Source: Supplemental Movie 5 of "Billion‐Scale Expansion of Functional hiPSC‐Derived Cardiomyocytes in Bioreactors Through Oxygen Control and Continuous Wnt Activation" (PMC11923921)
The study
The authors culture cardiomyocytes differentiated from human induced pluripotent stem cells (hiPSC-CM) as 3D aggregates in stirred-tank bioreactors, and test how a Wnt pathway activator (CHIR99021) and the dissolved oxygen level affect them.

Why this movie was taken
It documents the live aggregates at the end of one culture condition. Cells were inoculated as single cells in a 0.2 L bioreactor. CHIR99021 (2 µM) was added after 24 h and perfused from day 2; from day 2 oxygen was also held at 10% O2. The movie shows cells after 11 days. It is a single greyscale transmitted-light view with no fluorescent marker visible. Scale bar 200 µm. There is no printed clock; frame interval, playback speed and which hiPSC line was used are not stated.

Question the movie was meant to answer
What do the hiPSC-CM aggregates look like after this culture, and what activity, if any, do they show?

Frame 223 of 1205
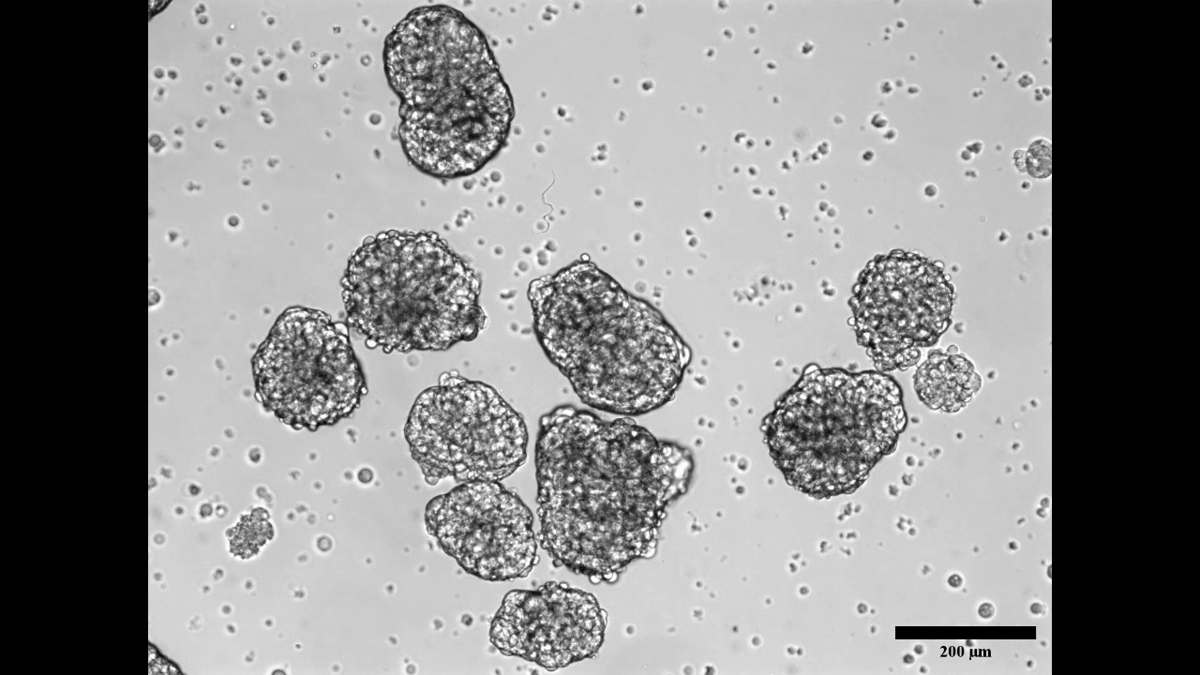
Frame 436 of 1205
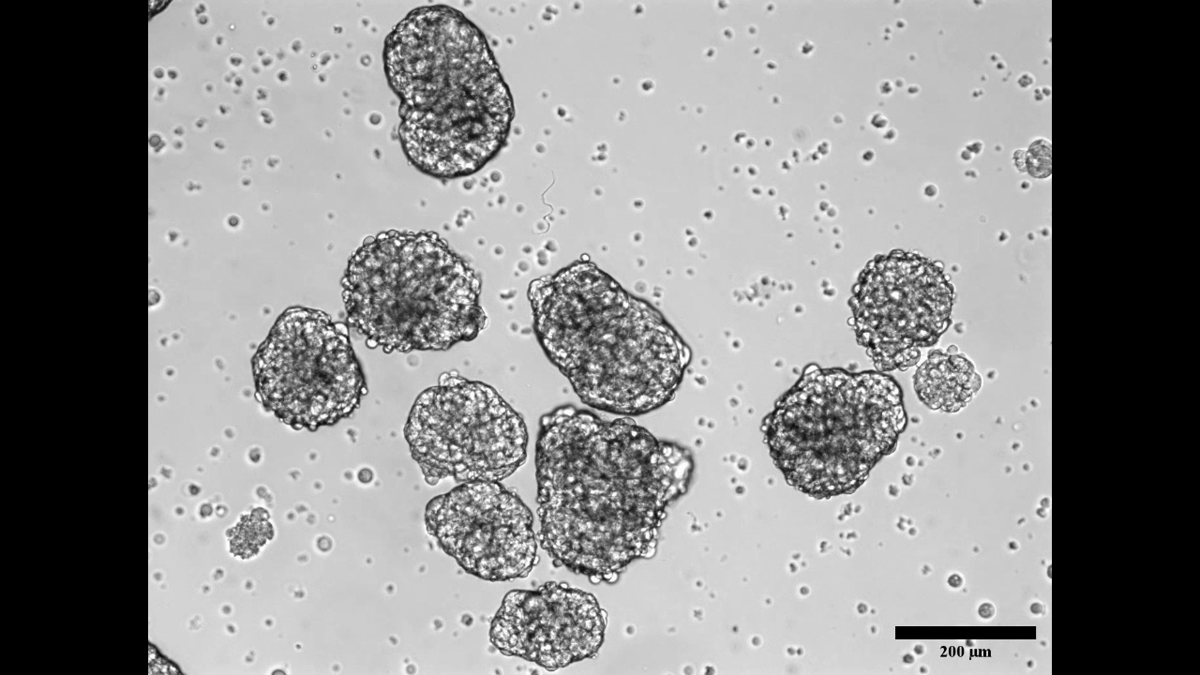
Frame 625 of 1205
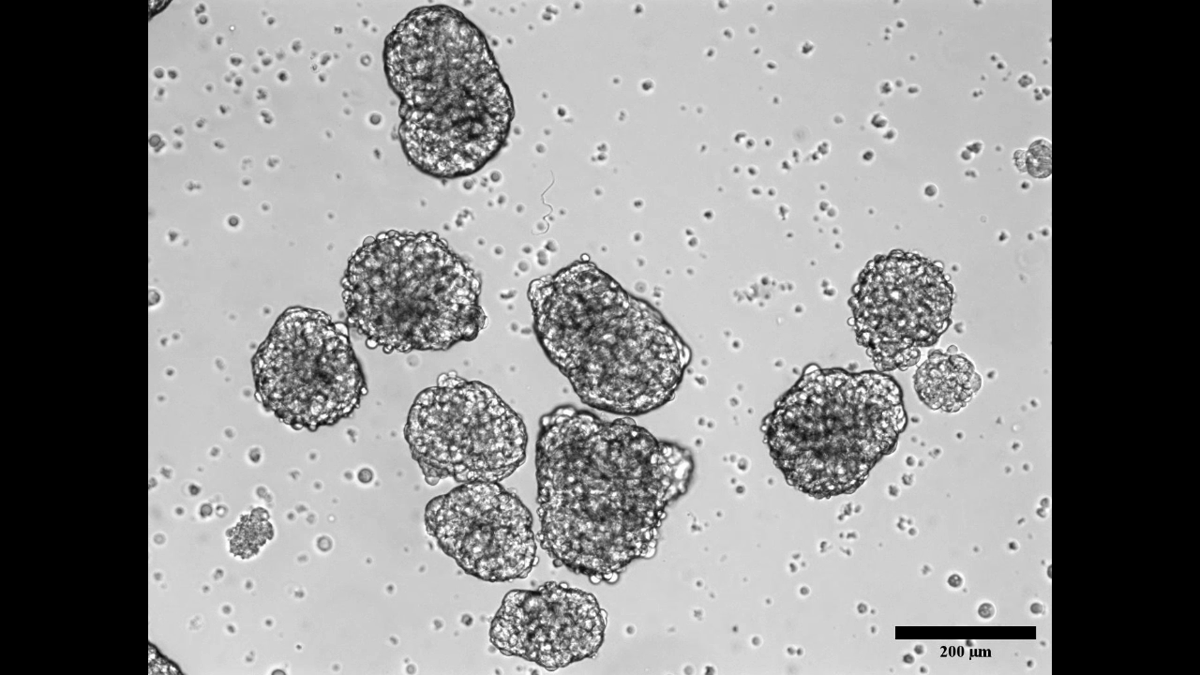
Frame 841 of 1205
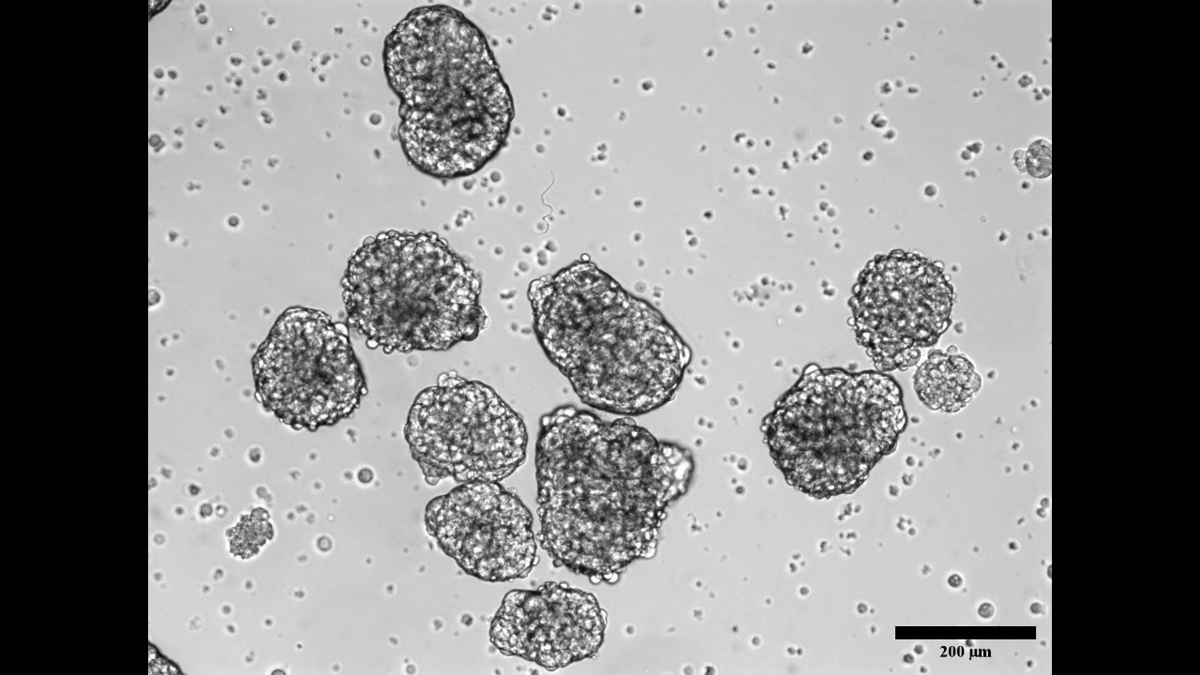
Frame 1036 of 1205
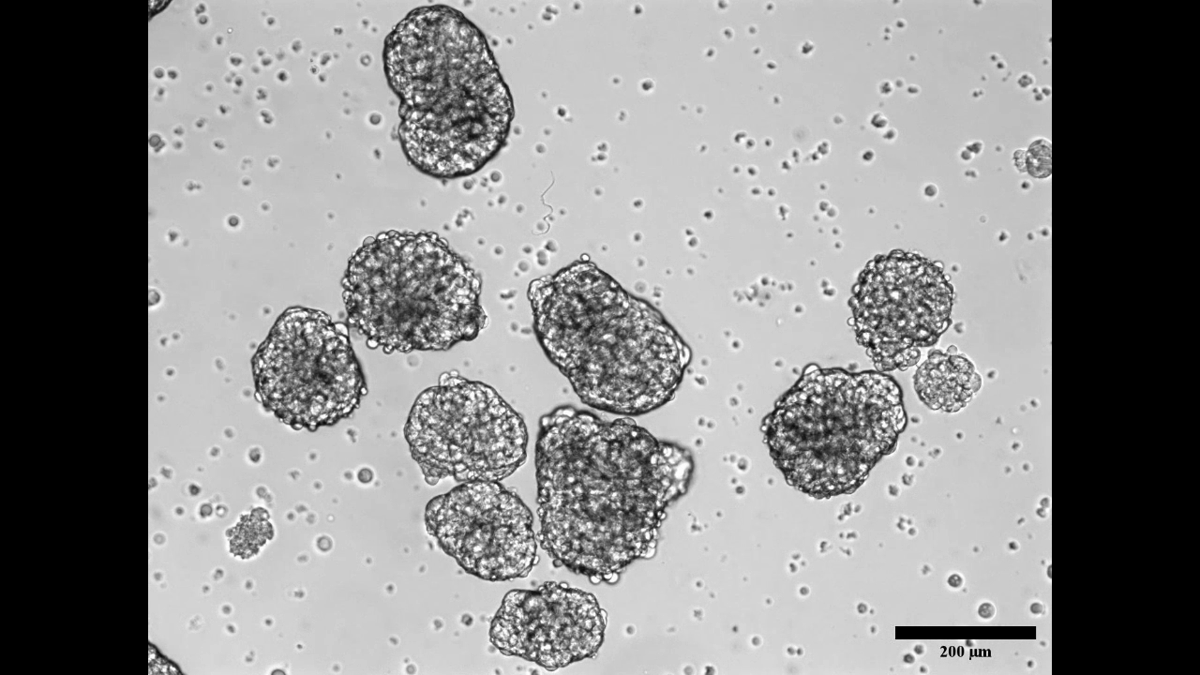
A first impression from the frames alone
Two joined aggregates pass force but usually not excitation; the one near-joint beat comes when the partner was already due. The first aggregate beats at about frames 79, 361, 616, 838 and 1078, and the partner at about 127, 469 and just after 838. When one beats alone, the other is dragged by about 0.7-1 µm with little internal distortion. The first aggregate's beats at 361, 616 and 1078 reach the partner about 234, 147 and 235 frames after its own last beat and do not promptly trigger it. The beat at 838 reaches it after about 370 frames of rest, and it contracts within about ten frames. The partner's only other complete interval is about 340 frames, so two readings remain: two independent clocks coinciding once, or weak coupling (electrical or stretch-activated) that succeeds only late in the partner's cycle. Adhesion between newly joined cardiac tissues can come before reliable gap-junction conduction.

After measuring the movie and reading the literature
Touching heart-cell clumps push each other, beat separately
In one pair of touching clumps of human heart muscle cells, each beat visibly moves the neighbour, but only one of five beats was promptly followed by a neighbour's beat, which chance could explain.

The test that would settle this, calcium or voltage imaging of the pair with paced beats, cannot be run on these files. Motion alone can show whether a clump contracts or is carried.

In this one pair the upper aggregate contracts five times, near frames 76, 359, 614, 837 and 1077, and the lower one three times, near 126, 468 and 840. Four of five upper beats are not promptly followed by the lower aggregate; one is. In the four upper-only beats the lower aggregate moves 0.72-0.86 px, about 1.0-1.2 µm, yet its shear never exceeds 0.12%, against 3.1% in its own beats. One reverse event, at 469, looks the same. Several other aggregates stay still. The movement is mainly away from the upper aggregate, so it is at least partly a push; adhesion is not shown.

At 838 the upper aggregate contracts and the lower one deforms by 841. Chance is favoured. That interval, about 372 frames, is longer than the only other one, about 342, so no beat was advanced. The beat at 79, which the reader left out, failed about 48 frames before the partner fired unaided. Independent clocks give such a coincidence within 4-10 frames, in that order, in 5-13% of simulated clips. Against this, only 3 of 76 ordered comparison pairs coincide within 4 frames, and the short lag is what coupling would give. Late-cycle electrical or push-triggered capture is therefore kept at 22-24%.

No other movie repeats the strong drag without capture (0 of 3 measured). In Movie S4 a pair at a narrow contact shows hardly any drag, and one close beat in six. In Movie S6 a pair moves together on 5 of 5 beats, but one member may be partly carried, so it is not a clean control for conduction.

The source paper cites the movie only for spontaneous beating. Its Figure 4 shows patchy connexin-43 within aggregates and intercalated discs in this condition, so junction proteins exist, but contacts between aggregates are not examined there or in Figures 1, 2, 3, 5 and 7. Figure 6 was not opened.

The nearest known work follows attached chick heart fragments before and through synchronisation, with partial entrainment on the way and interface motion accompanying earlier synchrony in atrial pairs. Human spheroids also synchronise through shared load and conduct after fusion. What is left as new is small: one human bioreactor pair in which being carried and contracting are separated beat by beat. The cause of the separate rhythms is untested.

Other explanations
Weak electrical coupling that succeeds only when B is fully recovered (about 17%). For: short lag in 1 of 5 A beats, at the longest recovery (about 370 frames); connexin-43 present in the condition. Against: 4 of 5 failures including frame 79; B's interval not shortened.
Stretch- or push-activated triggering (about 7%). For: B contracts while the push is at its steepest. Against: a similar push of about 1 µm failed in 4 of 5 beats.
B excited on every beat but too weak to see (under 3%). Shear at or below 0.12% versus 3.1% leaves little room in 4 of 4 beats; calcium-only responses cannot be seen.
Artefact: stage motion, drift or splicing (under 1%). The bottom, L1, top and small aggregates stay flat through the same frames.
Pull versus push: unresolved. Movement is mainly away from A; return to rest needs some tether, to A or to the dish.

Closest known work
NEAREST, PMC7552607 (opened): attached chick heart fragments are followed before and through synchronisation, with partial 1:n entrainment hours before 1:1, and interface motion accompanies earlier synchronisation of atrial pairs. Same: touching, spontaneously beating tissues not in 1:1, with motion at the contact. Differs: chick tissue, up to 40 h, 262 pairs. Left as new: one hiPSC-CM bioreactor pair in which rigid carriage and active deformation are separated beat by beat.
PMC8313529 (opened): two human spheroids not in direct contact beat independently until a shared probe loads them, then synchronise mechanically. Differs: imposed load, and synchrony results.
PMC5929561 (opened): fused cardiomyocyte spheroids conduct within 7 h (delay about 6 ms); fibroblast spheroids delay about 102 ms, with block in 9 of 35. Differs: electrical imaging, designed fusions.
PMC7854667 (opened): healthy fused iPSC-CM rings activate in synchrony. Opposite outcome.
PMC13271624 (abstract only): hiPSC-CM often lack robust electrical and mechanical coupling.

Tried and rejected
A running-median reference gave apparent strain in B during A-only beats (up to about 0.4 on the normalised affine scale); pre-beat references and rigid/non-rigid splitting showed mostly rotation. Flow maps could not show whether B's contraction starts at the contact: sampling too coarse. A slower flow script returned nothing and was replaced by affine tracking. I first used the S6 pair as a positive control for conduction; a check shows one member may be partly carried, so that use is withdrawn. S4 coincidences (775/781, 556/568, 547/556) do not recur on most other beats and are not taken as coupling. S6 upper-left pair: one member too noisy to time.

